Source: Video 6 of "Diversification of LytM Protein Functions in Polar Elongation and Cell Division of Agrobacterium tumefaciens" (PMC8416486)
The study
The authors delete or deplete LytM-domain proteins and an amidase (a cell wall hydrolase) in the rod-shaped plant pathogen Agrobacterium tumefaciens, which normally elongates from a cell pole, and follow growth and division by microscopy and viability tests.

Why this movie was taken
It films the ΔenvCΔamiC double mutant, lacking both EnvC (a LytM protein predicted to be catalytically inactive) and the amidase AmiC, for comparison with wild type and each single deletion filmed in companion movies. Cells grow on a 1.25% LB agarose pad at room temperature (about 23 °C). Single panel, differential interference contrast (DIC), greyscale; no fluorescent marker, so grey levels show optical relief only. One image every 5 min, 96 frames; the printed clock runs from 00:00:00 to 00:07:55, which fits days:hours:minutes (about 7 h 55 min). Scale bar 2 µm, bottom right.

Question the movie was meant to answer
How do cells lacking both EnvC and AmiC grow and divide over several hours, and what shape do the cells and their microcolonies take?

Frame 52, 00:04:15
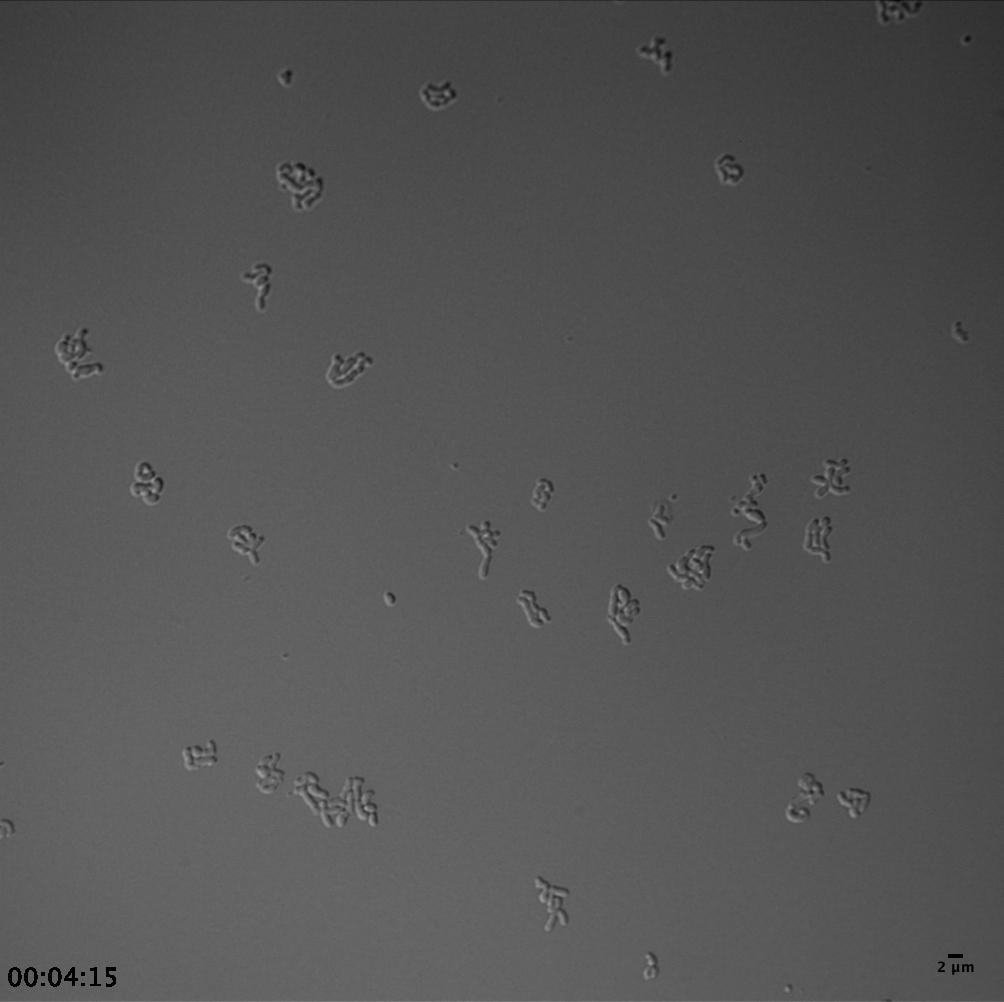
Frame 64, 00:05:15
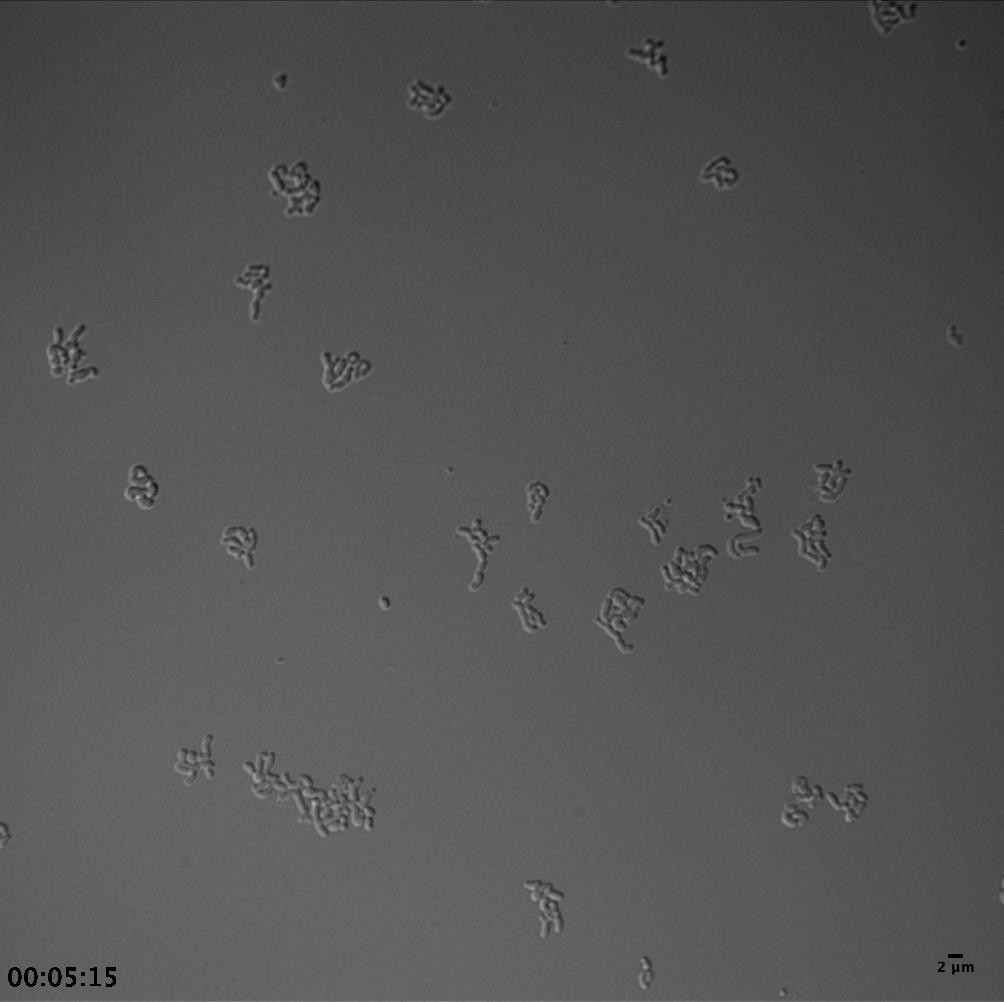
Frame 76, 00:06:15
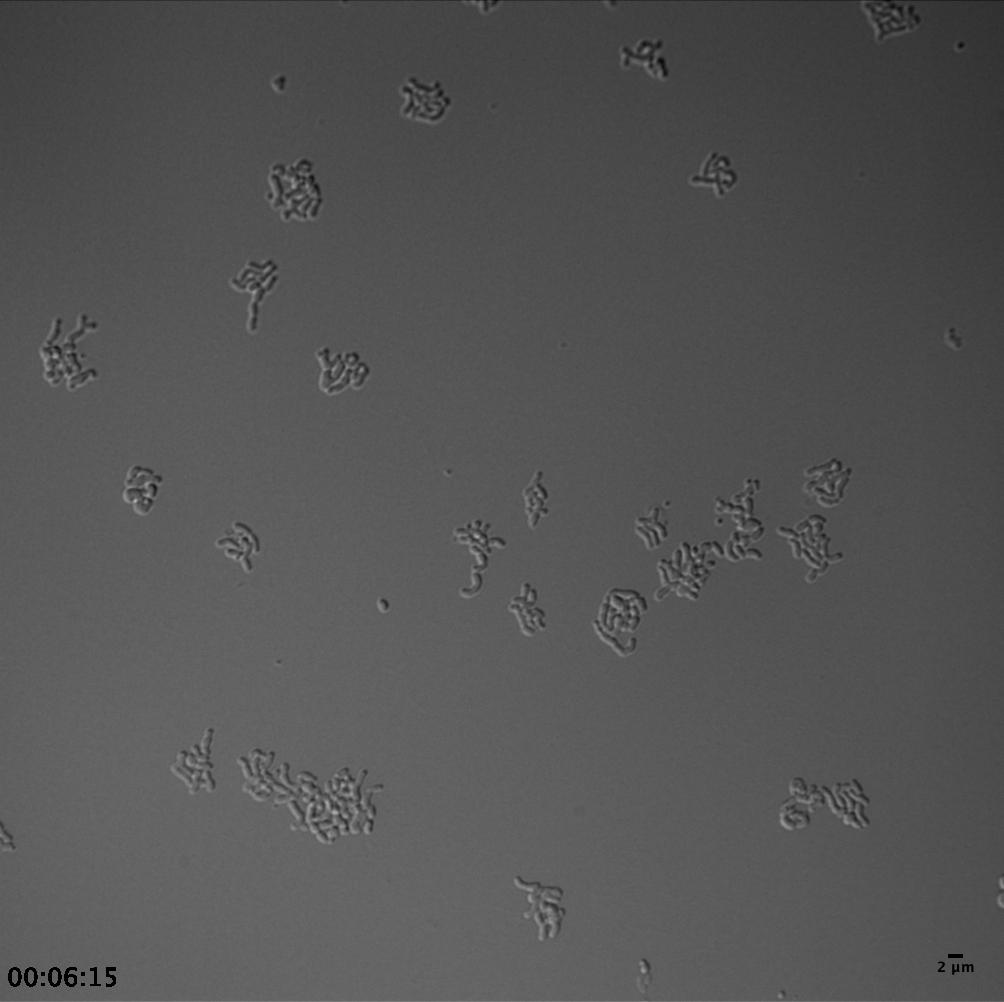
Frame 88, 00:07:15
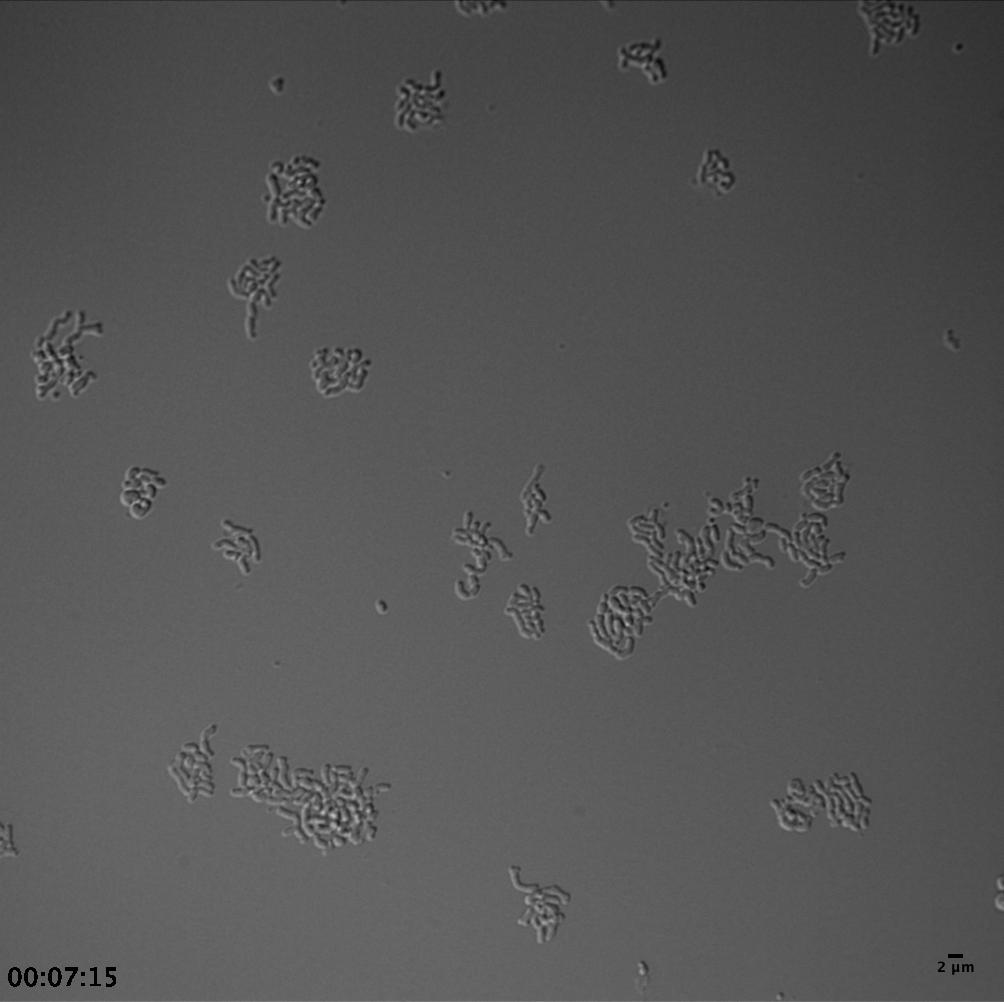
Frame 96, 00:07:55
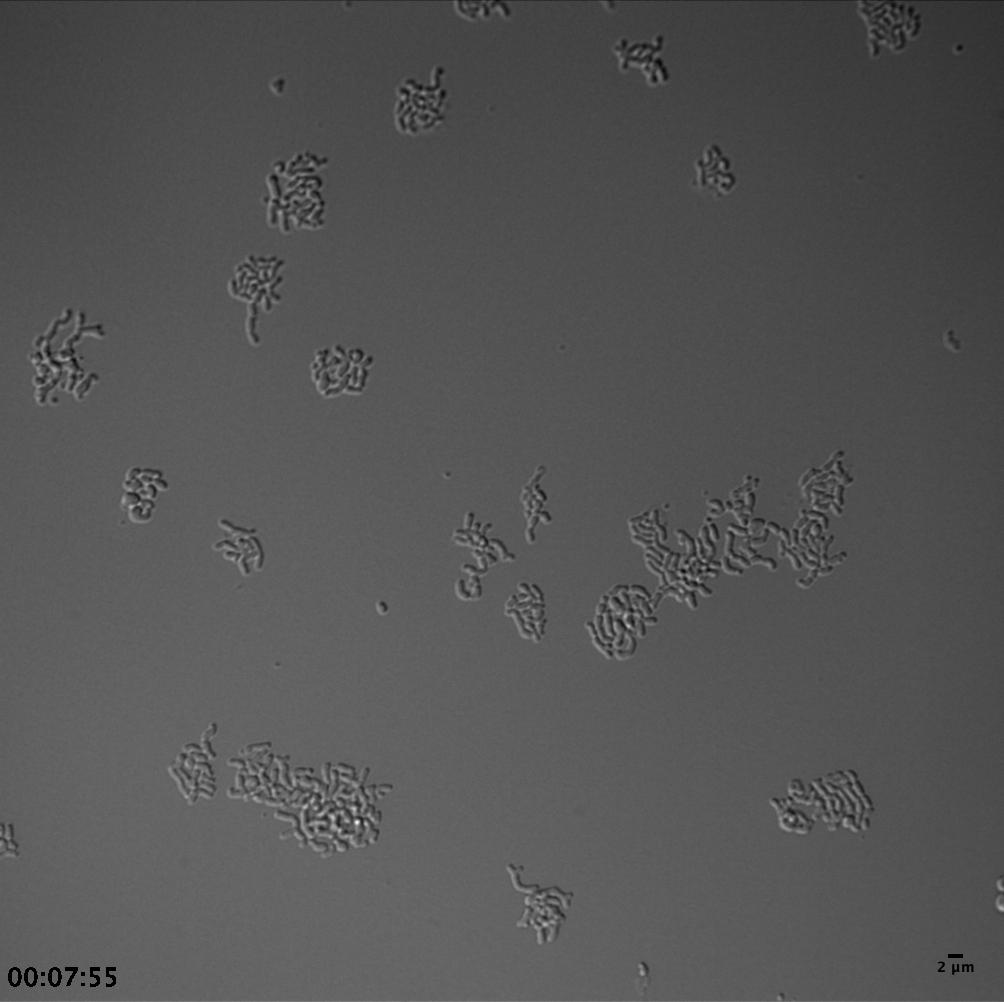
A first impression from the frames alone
Lysis takes single compartments abruptly while adjoining segments survive. Seen: in five places one or two lobes lose nearly all relief within a single five-minute interval while the neighbouring rods stay sharp and mostly grow on. Established: a shared cytoplasm would not normally let one half survive the rupture of the other. Inference: membranes close well before the daughters move apart, and the failing wall is local. Similar losses occur in the single-mutant companion films and one rod fades in wild type, so specificity to the double mutant is open.

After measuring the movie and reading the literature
Mutant bacteria burst beside surviving neighbours
In a mutant of a plant-infecting bacterium, six bodies in clumps (one of the six only probable) lost their contents within five to ten minutes while touching neighbours survived; in two of the six the lost and surviving cells could be seen as separate bodies more than two hours earlier, so ordinary death of one cell beside an older sibling is the simplest reading, although no dye was used to prove it.

Agrobacterium lacking EnvC and AmiC grows as bent cells in irregular clumps. The first reader saw parts of clumps lose relief while adjoining rods survived, and inferred that membranes seal long before daughters part. The test that would decide this, a membrane or cytoplasm marker, cannot be run on DIC, so continuity is untested in all six events.

The losses are real: 5 of 5 were returned by an abrupt-loss detector, with one probable extra. Integrated signal falls from 50-65 to near background in one five-minute interval, two in one case, while neighbours held in 5 of 6. Raw relief falls less in two crowded clusters, the weakest cases. Stationary ghosts remain in three of six. Lysis is the likely cause, but no dye shows it.

Lineage weakens the interpretation in 2 of 6 events. The arched cell lost at frame 52 and its survivors were two bodies by about frame 20. The T-shaped body lost at frame 80 showed a gap to the surviving lobe from frame 50, but the gap partly filled by frames 71-77. In a third, the ring lost at frame 75, new growth beside the neck by frames 34-38 suggests division was over, yet the lobes never visibly parted, so this one also fits the reader's idea. Three events remain unresolved.

More than one lobe can go at once: a rod with its bud, two arms of the T, and in delta-amiC both lobes of a necked cell. That neck, 0.52 of the weaker lobe, resembles the 0.61 neck where only one lobe died. With one of each, this shows only that DIC neck depth is a poor guide. For the rod and bud, the measured path was at floor, which does not support shared cytoplasm.

The losses are not confined to the double mutant: 3 of 3 companion movies opened have them, including one wild-type rod. Six in about 865 cell-hours against one in about 574 points upward but is not convincing (p about 0.16), and counting was not blind.

The paper reports viability loss without chaining; in passages read it describes lysis only for DipM, and Figs 3 and 4 do not score it. Sealed, unsplit compartments are known in hydrolase mutants of other bacteria (PMC5607218). What remains is an unreported but ordinary observation: occasional abrupt loss of one cell beside a survivor, cause unknown.

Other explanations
(a) One membrane-sealed compartment dies in a pair that has not yet separated (the reader's reading): about 15%. For: E5 (1 of 6) fits it, 3 of 6 are unresolved, and E3 re-contacted. Against: 2 of 6 were visibly separate earlier. Also, several lobes can go together: rod plus bud in E2, both arms of E3 (a corner without a neck), and in delta-amiC both lobes at f38 (163 > 34 and 182 > 33) across a neck at 0.52 of the weaker lobe, like E5's 0.61. That is one neck against one neck; it shows only that DIC neck depth is a poor guide. Membrane sealing before daughters part is ordinary in any case (established knowledge).
(b) Defocus or lifting: about 3%. Against: neighbours sharp, ghosts stationary, no return.
(c) Local septal-wall failure caused by loss of EnvC/AmiC: untested, about 7%; no rupture site can be seen, and a wild-type rod vanishes the same way (1 case).
(d) Higher lysis rate in the double mutant (a separate question): unsettled. Crude cell-hours from area: double 6/865, wild type 1/574, delta-amiC at least 4/2918, delta-envC at least 2/6423. The point estimate is about four times wild type, in the direction of the reader's idea, but one-sided binomial p is about 0.16 (my arithmetic), scoring was not blind, and crowding under-counts the single mutants.

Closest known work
Nearest opened: PMC5607218 (passages). It states that E. coli envC nlpD and other hydrolysis mutants form chains with sealed cytoplasm and uncleaved septa, and that Caulobacter delta-dipM has fused inner membranes with wall between bodies, while delta-ftsE keeps continuous cytoplasm. Same: sealing before parting in this pathway. Differs: species, EM evidence, no lysis time course. Left as new: only the unreported count of abrupt losses on pads in these strains.
PMC8416486 (source, opened in part): same strains; viability loss, no separation defect; single-cell lysis here not described.
PMC7822825 (opened, passages): S. meliloti amiC/amcA polarity inversion; AmiC 'may rather have an accessory function in septum splitting'; no compartment lysis in passages found.
PMC5900048 (opened, passages): loss of FtsZ in A. tumefaciens stops separation and lyses cells; different defect.
PMC11527210 (opened, passages): A. tumefaciens LD-transpeptidase mutants; nothing comparable found.
PMC12440217, PMC12288456: not opened, search openings only.

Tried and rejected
(851,440) f83 and other high-ranked hits of the second detector are rearrangements, not losses. That detector masked the bottom rows and missed E5, which the first had found. Most wild-type and dense-colony hits are cell movement. The claim that E2's rod and bud share cytoplasm was dropped as evidence: the path measurement was at floor and only the simultaneous loss remains. Lysis rate is not used as evidence. Searches for one-sibling lysis in Agrobacterium found no direct precedent.

